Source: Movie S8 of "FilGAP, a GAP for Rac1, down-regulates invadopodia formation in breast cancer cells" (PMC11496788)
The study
The authors ask what FilGAP, a GTPase-activating protein for the small GTPase Rac1, does in invadopodia (actin-rich protrusions that degrade extracellular matrix) of cultured breast cancer cells, and whether lipid binding by its PH domain matters.

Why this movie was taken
It tests the FilGAP mutant R39C, which cannot bind PIP3 or PI(3,4)P2. Rat mammary adenocarcinoma MTLn3 cells were co-transfected with mCherry-cortactin and GFP-FilGAP R39C, plated on gelatin for 1 hour, serum-starved for 3 hours, then given 50 ng/ml EGF and imaged immediately. The single greyscale panel should be mCherry-cortactin, a core invadopodia component; the GFP channel is not shown. The authors use spots of mCherry-cortactin to score invadopodia. Fluorescence microscope, 100x objective, EMCCD camera, 37°C. 31 frames, one every 2 min; the printed clock runs from 00:00 to 01:00 (hours:minutes). Scale bar 10 µm. Other movies show cells with GFP alone or other FilGAP constructs.

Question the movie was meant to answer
In a cell expressing the R39C mutant, how does the cortactin signal, including any spots, behave during the hour after EGF?

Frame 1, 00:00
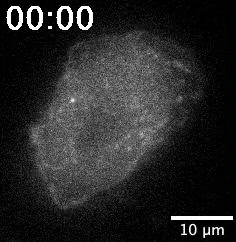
This MTLn3 carcinoma cell carries the machinery for building invadopodia: cortactin, which binds Arp2/3 and stabilizes branched actin, gathers with N-WASP and cofilin into ventral cores that later recruit proteases to digest matrix. In other work, growth factor signalling assembles such precursors within seconds, and Tks5 binding to PI(3,4)P2 then begins to anchor them (PMC5099927). Rac1 drives lamellipodia, but its role at invadopodia is disputed: some studies find that it promotes their formation (PMC9337990, PMC10920093), others that Rac1–PAK1 signalling dismantles them (PMC5388532). FilGAP switches Rac1 off, so it could affect both structures, and the direction cannot be assumed. The R39C mutant cannot bind PIP3 or PI(3,4)P2, so the test is whether the cell can form and keep cortactin spots when the added FilGAP cannot be guided by these lipids.

Starved and only just given EGF, the cell is close to its resting state. Most mCherry-cortactin is spread through the cytoplasm, with only weak enrichment along parts of the margin, including a short streak near one edge, so there is little sign of strong cortical actin assembly yet. One compact spot stands out inside one side of the cell, with a few fainter ones near the opposite side. The bright spot is probably a pre-existing invadopodium or precursor, but a cortactin-bearing vesicle would look similar; its persistence will help, and matrix degradation is not shown.

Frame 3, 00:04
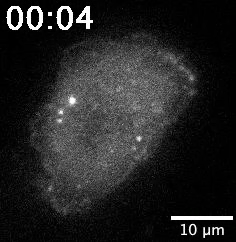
The cell answers EGF within two minutes by concentrating cortactin at several inner sites, most strongly at the spot already present. There cortactin flares into a broad, irregular patch, then condenses by 00:04 into a round spot still brighter than at the start, with two smaller spots beside it. This is the pattern expected if Src and N-WASP-Arp2/3 signalling drives a burst of branched actin that then settles into compact cores, though a brief ventral ruffle could explain the flare. Because the main spot stays in place, an anchored invadopodium precursor is now likelier than a drifting vesicle.

Near the opposite side, a cluster of spots appears at 00:02 but mostly fades, leaving one clear spot and a fainter neighbour, so many assemblies are short-lived. Cortactin also lines one stretch of margin by 00:04, probably Rac1-driven cortical actin. Early spots can therefore form while R39C is expressed, but this says little about the mutant: a cell given wild-type FilGAP also shows a burst of small spots at 00:02–00:04, and this cell presumably still has its own FilGAP. Whether spots last remains open.

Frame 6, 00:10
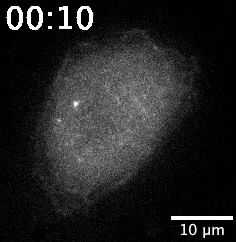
The cell is now taking down most of the cortactin assemblies that EGF provoked, so the early burst is giving way to net disassembly. The assembly near the opposite side fades by 00:06 and is lost by 00:08. Beside the main core, two small spots give way to one brighter spot by 00:06, through fusion or the loss of one. By 00:10 that spot is gone from its 00:08 place, and only a faint one remains about 0.8 µm away, where the second small spot had been at 00:04; it may have shifted, or the second site may persist weakly. The main core persists but shrinks. Since cytoplasmic cortactin remains as bright, bleaching does not explain the selective losses, though a focus shift could contribute.

Branched actin is probably being debranched and severed faster than N-WASP–Arp2/3 rebuilds it. Rac1 could hasten this or oppose it, and Rac1 is not shown. The main core also shifts inward by about 0.8 µm, slightly weakening my case for firm anchoring.

At the same time the thick cytoplasm draws in from much of the margin, leaving thin, faint sheets around it, and the edge on the core side retreats by one to two micrometres. Cortactin's bright marginal band breaks up too. The cell thus contracts rather than spreading, as the initial cortical actin response wanes.

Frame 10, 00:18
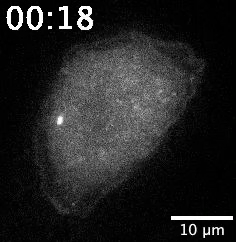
The cell swaps one cortactin core for another. The original core, present since before the EGF response, shrinks by 00:12 and is gone by 00:14, while the neighbouring site, almost lost at 00:12, flares into a bright spot. That spot grows and elongates through 00:18 while staying in place. The core could have moved nearly 4 µm in two minutes, but because the new spot sits where the faint one had been, renewed Arp2/3-driven branching there is likelier. Remnant actin, adhesion proteins or scaffold at that site may have reseeded it, and cortactin released from the first core may have helped. The earlier net-disassembly reading therefore holds for most sites but not for this one.

Cortactin also marks thin flaps at both ends of the cell, plus an inner streak and a thin projection seen only at 00:16, probably brief Rac1-type ruffling. R39C thus still permits a core to be built late; four minutes is too short to call it stable.

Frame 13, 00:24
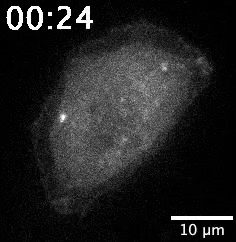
The cell keeps its replacement core going while pushing out its margin mainly at and beside one end. The core has now lasted about ten minutes since it flared at 00:14, so Arp2/3 branching has probably kept pace with actin turnover there, where most earlier sites failed. By 00:24 it is slightly smaller and dimmer, which may be the start of disassembly. It has also crept inward by roughly 0.6 µm, in step with the nearby edge of the thick cell body, so it may be tied to moving cortex or cytoplasm rather than locked to the gelatin.

Near the opposite end a fainter cortactin spot appears only at 00:24, so the cell may still be starting precursors, though one frame cannot exclude a vesicle or ruffle.

A thin sheet advances one to two micrometres along the tip side, and cortactin collects at the protruding tip from 00:20. Elsewhere the outer edge hardly moves, so the total footprint grows by only about 4% and the sheet on the core side does not amount to general spreading. This looks like local, EGF-driven lamellipodial growth. Poorly targeted R39C might leave Rac1 less restrained there, but EGF alone could produce it.

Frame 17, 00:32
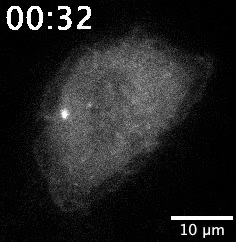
The cell is rebuilding and holding its replacement cortactin core, so the dimming at 00:24, which I suggested might begin disassembly, was only a dip. Cortactin refills the core by 00:26, and at 00:32 the core is larger and brighter than at 00:24. It has now lasted 18 minutes, so N-WASP–Arp2/3 branching probably still renews its actin while cortactin slows debranching. It moves inward by another 0.6 µm or so, which leaves firm anchorage to the gelatin in doubt; matrix degradation remains untested.

Elsewhere, precursors still fail. The spot near the opposite end is lost by 00:26, and a faint spot about 4 µm from the core appears only at 00:32. One durable core can thus coexist with R39C. The mutant may fail to reach this site and switch off Rac1 there, but a GFP-only cell also holds one spot through this period, so the core need not owe anything to the mutant.

At the protruding tip, cortactin narrows into a thin rim at 00:28–00:30, as in an active lamellipodial edge, then weakens by 00:32. Branching there probably slackens while the core persists, suggesting separate local control.

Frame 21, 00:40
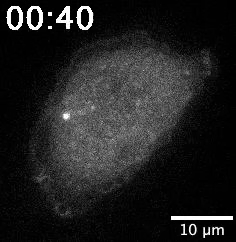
The cell maintains its main cortactin core, now 26 minutes old, while a second, much weaker cortactin signal persists beside it. The main core fluctuates and is smaller and rounder by 00:40 than at 00:32, but stays far brighter than the cytoplasm, so actin assembly there probably still balances turnover. The neighbour about 4 µm away stays faint, brightens and elongates at 00:38, then dims by 00:40. Its presence in every frame for eight minutes corrects my grouping of it with failing precursors. It does not stay put, however: it lies about 1.2 µm from its first position at 00:34, then works its way back, so its distance from the core falls from 4.2 to 3.7 µm and returns to 4.4 µm while the core shifts by less than half a micrometre. This is not shared movement of the cortex or stage. It fits either a mobile cortactin-bearing endosome or separate, short-lived actin assemblies at nearby sites.

Cortactin returns to the protruding tip, forming a bright rim by 00:38 that breaks into patches by 00:40, while patches also appear at the opposite end. Rac1–Arp2/3 activity probably comes in local pulses there. A core can therefore persist in this R39C cell, but one cell cannot show the mutant's effect on lifetime.

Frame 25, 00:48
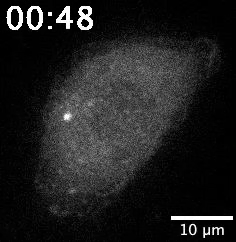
The cell keeps its main cortactin core, now 34 minutes old, while the thin sheet beside it narrows. The core swells and elongates at 00:44, then returns to a compact spot, so actin branching probably surges briefly before turnover restores the balance. A faint, diffuse cortactin patch about 3 µm from the core at 00:44 breaks into specks by 00:46, perhaps a brief ventral ruffle. The core moves by only about 0.2 µm overall. The sheet narrows from both sides after 00:44: its outer edge withdraws by 0.4–0.9 µm while thicker cytoplasm pushes out into it. With so small a withdrawal, the core's steadiness is only weak support for attachment to the gelatin, and degradation is still not shown.

The weaker neighbour fades by 00:44, broadens and brightens at 00:46, then dims again, shifting by under a micrometre while the core stays put. It could be an unstable precursor that keeps reforming, or a vesicle.

At the protruding tip, cortactin condenses into bright patches at 00:42 and opens into a faint loop by 00:48, probably a folding ruffle, as the tip advances about 1 µm. Rac1-type edge remodelling therefore continues without dismantling the core.

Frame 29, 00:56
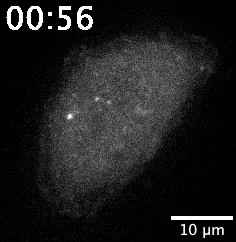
The cell keeps its main cortactin core, now 42 minutes old, while a precursor-like spot builds nearby. The core shrinks by 00:56, losing about a third of its excess signal since 00:48 while the cytoplasm barely dims, but stays the brightest site, so turnover may be gaining slightly; earlier dips recovered. It also moves inward again, by about 0.4 µm.

The weaker neighbour was a diffuse smear at 00:48. At 00:50 a compact spot lies more than 1 µm farther inward, then holds that place within a few tenths of a micrometre through 00:56. The smear may have condensed and moved, or a new site may have replaced it. Its steadiness from then on favours N-WASP–Arp2/3 assembly at a fixed site over a travelling vesicle, though a docked endosome remains possible. A second small spot, about 2 µm away, appears only at 00:56 alongside a broader diffuse patch deeper in the cell; one frame cannot show whether these become cores.

At the tip, cortactin forms a patchy rim from 00:50 to 00:54, then weakens as the tip draws back by about 1 µm, while a thin flap spreads near the core side by 00:54–00:56. Rac1-type protrusion has probably shifted along the margin. This R39C cell thus still starts cortactin assemblies nearly an hour after EGF.

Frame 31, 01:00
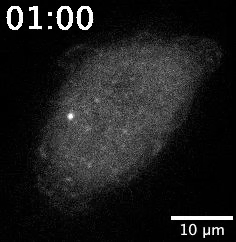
The cell ends the hour still maintaining its main cortactin core, now 46 minutes old. The core broadens at 00:58 and is round and compact again by 01:00, within about 0.2 µm of its earlier place. It regains roughly a quarter of its signal after the low at 00:56 but stays well below its strongest surges, so the balance between Arp2/3 branching and actin turnover probably still holds, at a lower level.

The second small spot and the deeper diffuse patch are both lost by 00:58, so neither became a core. The older neighbour holds its place within about half a micrometre but is faint by 01:00, as expected of a weak precursor losing actin. Faint new specks toward the opposite end appear only at 01:00 and cannot be judged.

At the margin, the flap on the core side pushes out by up to 1 µm with a thin cortactin rim, and the tip regains most of the ground it had just lost, probably through Rac1-driven branching.

R39C is thus compatible with one durable core among many short-lived assemblies. A GFP-only cell also keeps one spot for most of the hour, so whether lost lipid binding changes their number or lifetime needs many cells of each kind, and whether this core degrades gelatin remains unknown.

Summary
EGF receptor signalling is known to drive N-WASP–Arp2/3 actin branching at invadopodium precursors and Rac1-dependent branching at the cell edge; cortactin stabilizes both networks. FilGAP turns Rac1 off, and R39C lacks PIP3 and PI(3,4)P2 guidance. This cell began with mostly diffuse cortactin and one distinct spot. By 00:02–00:04 cortactin flared at that spot and gathered at several others, but by 00:10 most had faded and the thick cytoplasm had drawn in from the margin, leaving a main core and a faint neighbour. The original core was lost by 00:14 as the neighbour flared. This replacement persisted for 46 minutes, to 01:00, dimming and recovering repeatedly but ending about a third weaker than at 00:44, probably because actin branching roughly kept pace with turnover. From 00:32 a weaker signal came and went 4–5 µm away, changing position by more than 1 µm at times, while other spots were brief. Meanwhile the cell extended one tip by about 5 µm between 00:06 and 00:52, formed transient ruffles and flaps, and drew in its opposite side, probably through pulses of Rac1–Arp2/3 activity. Neither FilGAP nor Rac1 activity was visible.

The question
In this cell, cortactin formed spots within 2–4 minutes of EGF, lost most of them by 00:10, then kept one compact core from 00:14 to 01:00. The 00:10 frame shows the fading original core and the neighbour; 00:32, 00:48 and 01:00 show the replacement core alongside a weaker signal. At most times only one or two clear spots were present. The companion cells give a first comparison. A GFP-only cell kept one spot from 00:02 to 00:56. A cell with wild-type FilGAP made only brief spots and then one lasting about eight minutes from 00:50. A cell with the R175A mutant made several spots by 00:06 and kept at least one to the end, and a cell with extra Rac1 kept several. The R39C cell therefore resembles the control more than the wild-type FilGAP cell, as expected if FilGAP suppresses lasting cores and needs its lipid-binding site to do so. This is one cell per condition, with expression levels unseen and endogenous FilGAP presumably present, so it suggests the effect without establishing it. Invadopodium identity still needs matrix degradation.

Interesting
1. The cell lost one core as its neighbour flared (00:12–00:14). The sites could compete for limited cortactin or Arp2/3, or one site could simply have been reactivated. The timing is clear, but the link is a guess from one event; rapid movement over 4 µm is less likely. Photoactivating cortactin in one core with second-scale imaging would test transfer.

2. The long-lived core shifted by roughly 2 µm in total between 00:14 and 01:00, in the direction in which the tip grew and the opposite margin withdrew. It may be carried as the cell creeps forward, or stage drift may add to it; the shift argues against simple fixed attachment to the gelatin. Confidence is moderate for the shared direction and low for the cause. Imaging cortactin with Tks5, fluorescent gelatin and fiducial beads would distinguish these.

3. The cell remodelled its edge while the core persisted, so actin control may be local. Whether Rac1 is low or high at the core is open: Rac1–PAK1 signalling is reported to dismantle invadopodia (PMC5388532) and Rac1 activation to promote their formation (PMC9337990), and the companion cell with extra Rac1 keeps many spots. Confidence is moderate for the separate dynamics and low for Rac1. A Rac1 FRET biosensor and local photoactivation of Rac1 would test it, with R39C compared against wild type.

